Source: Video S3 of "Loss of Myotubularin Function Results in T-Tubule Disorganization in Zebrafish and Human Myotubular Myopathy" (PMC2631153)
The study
The authors inject 1–4 cell stage zebrafish embryos with antisense morpholinos against myotubularin, a lipid phosphatase mutated in human myotubular myopathy, or with a control morpholino, and examine movement, muscle structure and muscle function over the first three days.

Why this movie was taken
It is the control for the touch test of motor behaviour. One larva, 72 hours post fertilization, had been injected with the control morpholino (a random sequence not found in the zebrafish genome). In this test the head, yolk sac or tail is touched with No. 5 forceps; the text does not say which was touched here. Single panel, transmitted light through a dissection microscope (about 20×), no fluorescent marker. Captured at 30 Hz; the printed clock, apparently in seconds, runs from 6.506 to 6.840, about 33 ms per frame. Of 11 frames only about 7 are distinct, so some repeat. No scale bar is printed.

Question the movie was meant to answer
How does a control-injected larva respond to touch, and how does its position change over time?

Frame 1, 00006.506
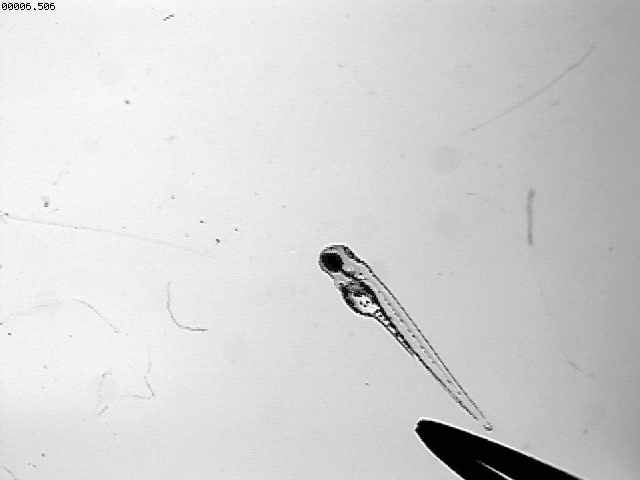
At 72 hours the larva carries a complete touch-to-swim pathway, and this frame catches it at rest. The tail fin and trunk skin are innervated by sensory neurons, Rohon-Beard cells and increasingly dorsal root ganglion neurons, while trigeminal neurons cover the head. In zebrafish generally, a touch drives hindbrain and spinal interneurons, then motor neurons that release acetylcholine onto the segmented trunk muscle. Depolarization spreads along T-tubules and releases calcium from the sarcoplasmic reticulum. One side shortens while the other is inhibited, and alternating bends then push the body forward.

Myotubularin removes phosphate from the membrane lipids PI3P and PI(3,5)P2, and its loss is thought to disturb the membranes that couple excitation to contraction. This control larva should keep that machinery, so it shows what the whole pathway can do.

The larva lies on its side, with one pigmented eye and the yolk and its extension in profile, as expected before the swim bladder inflates. Its trunk is straight, so neither flank is visibly contracting more than the other. The forceps sit beside the tail tip, making the tail the likely touch site, though contact itself cannot be confirmed.

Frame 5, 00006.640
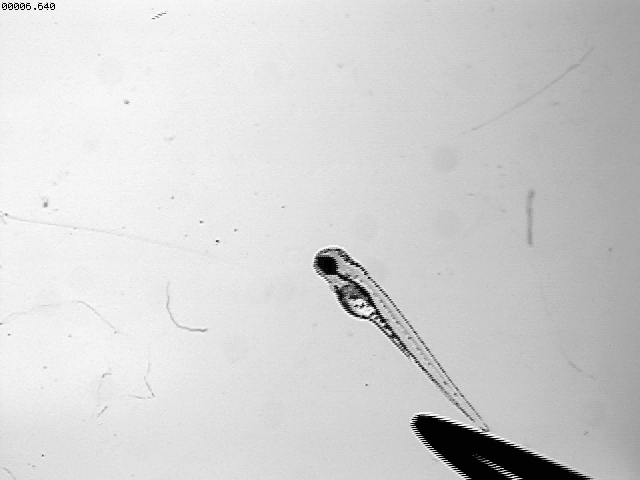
The tail skin is now meeting the forceps, but the swimming muscle has not visibly answered. Over 134 ms the forceps close the gap to the tail tip, strengthening the earlier suggestion that the tail is the touch site, although an overlap in this flat view cannot fully prove contact. The larva shifts by only a small fraction of its body length, with head, yolk and trunk moving together and the trunk still straight. Without a bend, this is probably passive displacement by the forceps or the water they move, not swimming.

If contact has begun, sensory endings in the tail skin may already be firing toward the spinal cord and hindbrain. In other larval zebrafish, strong touch can trigger the Mauthner escape circuit, and the first bend follows within milliseconds to tens of milliseconds. The straight trunk therefore suggests that effective contact is very recent, or that the stimulus has not yet reached threshold.

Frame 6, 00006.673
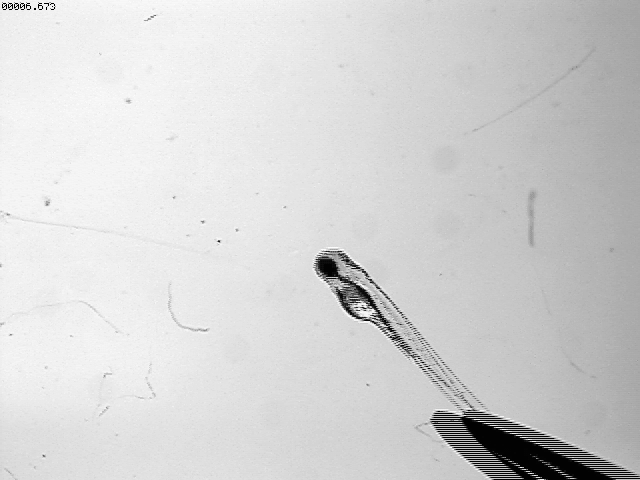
The forceps are now dragging the tail sideways, and the larva follows passively, without a swimming contraction. Interlacing merges two instants about 17 ms apart: the head barely moves between them, while the separation grows steadily toward the tail. The trunk stays straight in both, so the body turns like a stiff rod hinged near its head. A contraction in the caudal segments would instead have curved the tail away from the line of the trunk.

The direction also argues for dragging. The larva still lies on its side, so this sweep carries the tail toward its back, whereas shortening one flank would bend it left or right, mostly out of this plane. The tail moves the same way as the forceps, which travel roughly an eighth of a body length between the two instants. The faint pointed outline beyond their tip is debris: it stays in place while forceps and tail both move.

Sensory endings in the tail skin are probably being stretched and firing by now, with signals on their way to spinal and hindbrain circuits. No motor answer has yet appeared.

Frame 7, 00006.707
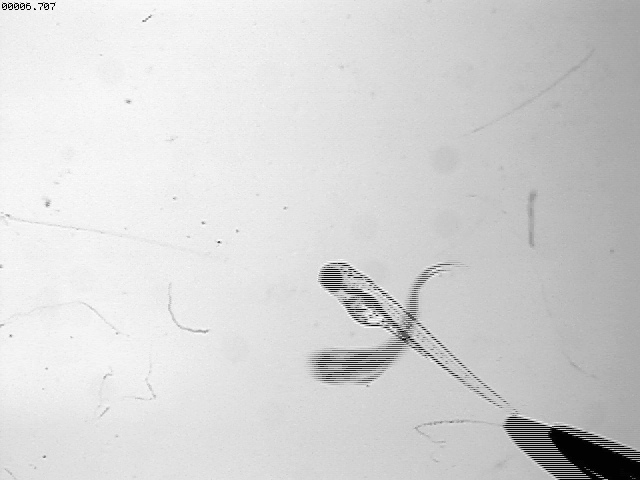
The larva has now answered with a strong whole-body contraction. Interlacing superimposes two instants about 17 ms apart. In the first the trunk is still nearly straight and the tail is still being dragged by the forceps. In the second the body is a smeared S, with its head swung round and its tail thrown more than half a body length from its last place beside the forceps. Muscle therefore went from no visible bend to a full bend in about 17 ms or less, which requires fast fibers and rapid calcium release, both evidently working in this control.

Trunk and tail curve in opposite directions, so muscle has evidently shortened on one flank in front and on the other behind. The middle of the body has moved only slightly, roughly an eighth of a body length, so the larva is mostly bending rather than yet travelling. In other larval zebrafish, tail touch can evoke such an S-start. A swimming wave after an unsampled C-bend would look similar.

The larva has also rolled off its side: two eyes now show on the head instead of one, so its back is turned toward the viewer and its left-right bends lie in this plane.

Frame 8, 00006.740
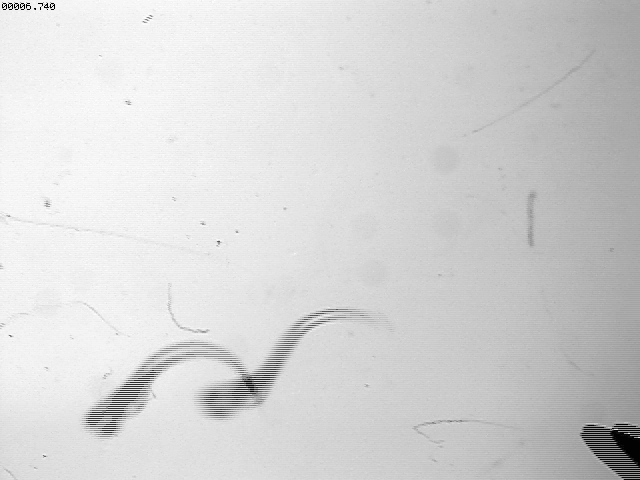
The larva has turned its contraction into thrust and is now swimming away under its own power. This frame again holds two instants about 17 ms apart: an S-shaped body, then an arched body about half a body length farther on, a speed near 28 body lengths per second. The head is now more than a body length from its resting place, while the forceps have withdrawn, so they cannot be pushing it.

Between the two poses the trunk just behind the yolk switches from bending toward one flank to bending toward the other, as expected if motor neurons activate the two sides in turn. The point where the curve reverses sits nearer the head in each successive pose, starting from the first S. Swimming waves in fish run tailward, so this apparent headward shift is best explained by undersampling: most of a tail beat probably passes unseen between poses. Fast muscle must then also relax within milliseconds, which requires rapid calcium reuptake into the sarcoplasmic reticulum.

Both eyes remain visible, but a bulge behind the head, probably yolk, still shows on one side, so the roll upright seems incomplete.

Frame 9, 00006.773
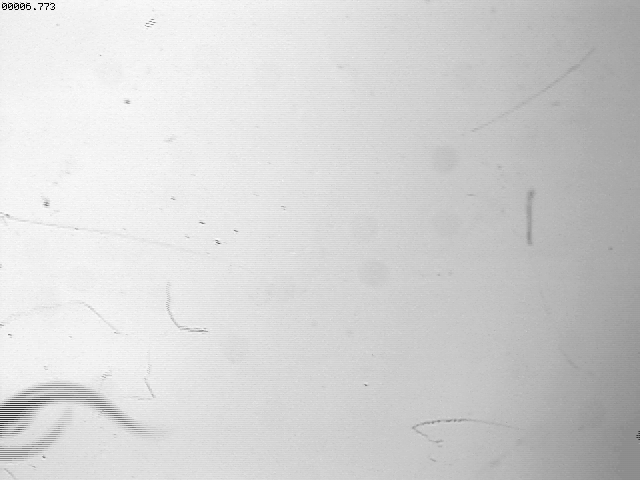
The larva keeps swimming at full speed, and its head has now left the field, soon followed by its front trunk. Two instants are again interlaced. In the earlier one the trunk arches as before, but the tail end is starting to curve back the other way. In the later one only the rear body remains, bent toward the opposite flank. The tail has therefore now reversed its bend, extending to the caudal segments the left-right alternation seen earlier in the trunk: motor neurons on one side fire while commissural inhibition, known from other larval zebrafish, silences the other.

The curve again appears shifted slightly toward the head compared with the previous poses. If the real wave runs tailward, roughly four fifths of a beat passes every 17 ms, or about 50 tail beats per second. This is an estimate from sparse snapshots, not a count of strokes.

The tail end advances by about two fifths of a body length between instants, similar to the earlier advance, so thrust has not visibly faded. The forceps are almost out of view, which rules out pushing. Repeated strong bends at this pace imply that coupling and calcium reuptake are keeping up.

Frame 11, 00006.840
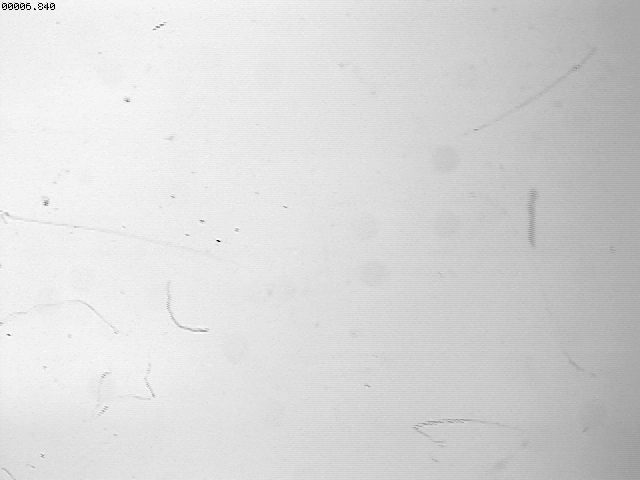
The larva has completed its escape from this field: its rear body, still bending at 6.773, is already gone by 6.807, and the view stays empty at 6.840. When last seen, its tail end was about a third of a body length from the edge, a distance its previous pace would cover in under 17 ms. The absence therefore fits continued swimming or a short glide and cannot tell them apart. Nearby debris has barely shifted, which argues against a current sweeping the larva out and supports muscle-driven thrust.

From its last straight pose, near clock 6.707, the larva took at most about 100 ms to leave, so touch triggered a fast response that carried it away from the forceps. That requires working sensory input, alternating motor output and repeated excitation-contraction coupling, although calcium release and reuptake are inferred, not measured. In other zebrafish, swimming episodes at 2 to 3 days can last a few seconds [PMC7029186], far longer than this interval; here total distance, duration and fatigue remain unknown. One control larva sets a reference, but cannot by itself show what myotubularin loss changes.

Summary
Touch on a larva's skin excites sensory neurons. In zebrafish generally, these drive spinal and hindbrain circuits, then motor neurons that excite the trunk muscle. T-tubules and sarcoplasmic reticulum turn that excitation into calcium release and shortening. Commissural inhibition lets the two flanks take turns.

At 6.506 this control larva rested on its side with a straight trunk. By 6.640 the forceps apparently met its tail. At 6.673 the forceps dragged the tail sideways while the trunk stayed straight, so this movement was passive. At 6.707 the larva went from nearly straight to a strong S within about 17 ms, its head swung round, its tail thrown away from the forceps and its body rolled so that both eyes showed. At 6.740 it was swimming without being pushed, at nearly 28 body lengths per second, its head more than a body length from rest. The trunk's bend had switched flanks between two instants. At 6.773 the head had left the field and the tail reversed its bend too, supporting left-right alternation, probably near 50 beats per second. By 6.807 the larva was gone. Neurons, calcium and muscle membranes were not imaged, so their roles are inferred.

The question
The control larva responds to touch, most likely on the tail, with a vigorous bend and rapid swim away from the forceps. The movie answers this clearly for the response and early displacement, and partly for position over time. The larva barely moves through 6.640, is passively dragged at 6.673, contracts at 6.707, travels more than a body length by 6.740, is partly out of view at 6.773 and absent from 6.807 on. From the last straight pose, the escape from the field takes at most about 100 ms. Exact contact time, individual strokes, final distance and swim duration are not resolved. One control larva cannot show the effect of myotubularin loss.

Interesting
First, the earliest active pose is an S, formed while the middle of the body had barely travelled. It could be an S-start, with muscle activated on opposite flanks in front and rear. Confidence is low to moderate, because an unsampled C-bend may have come first within the same 17 ms. Filming at 1,000 frames per second, with and without Mauthner-cell ablation, would test this.

Second, the larva rolls from its side within about 17 ms as it contracts: one eye is visible just before, two just after, although the yolk still bulges on one side, so the roll looks incomplete. Balance circuits or the bend itself could turn the body. Confidence is high that it rolls and low on the cause. Two-camera filming of larvae with and without working otoliths could separate these.

Third, the trunk stays straight through several successive instants, at least about 35 ms, while the forceps drag the tail, before contraction. Touch-evoked C-starts in other larvae of this age, stimulated on the head, can begin within 25 to 30 ms of the stimulus [PMC6449028]. The stimulus may need to build or move quickly to reach threshold, or the tail may use a slower route. Confidence is low, because contact time is uncertain. A force-sensing probe combined with electrical recording from sensory neurons would measure the true delay.

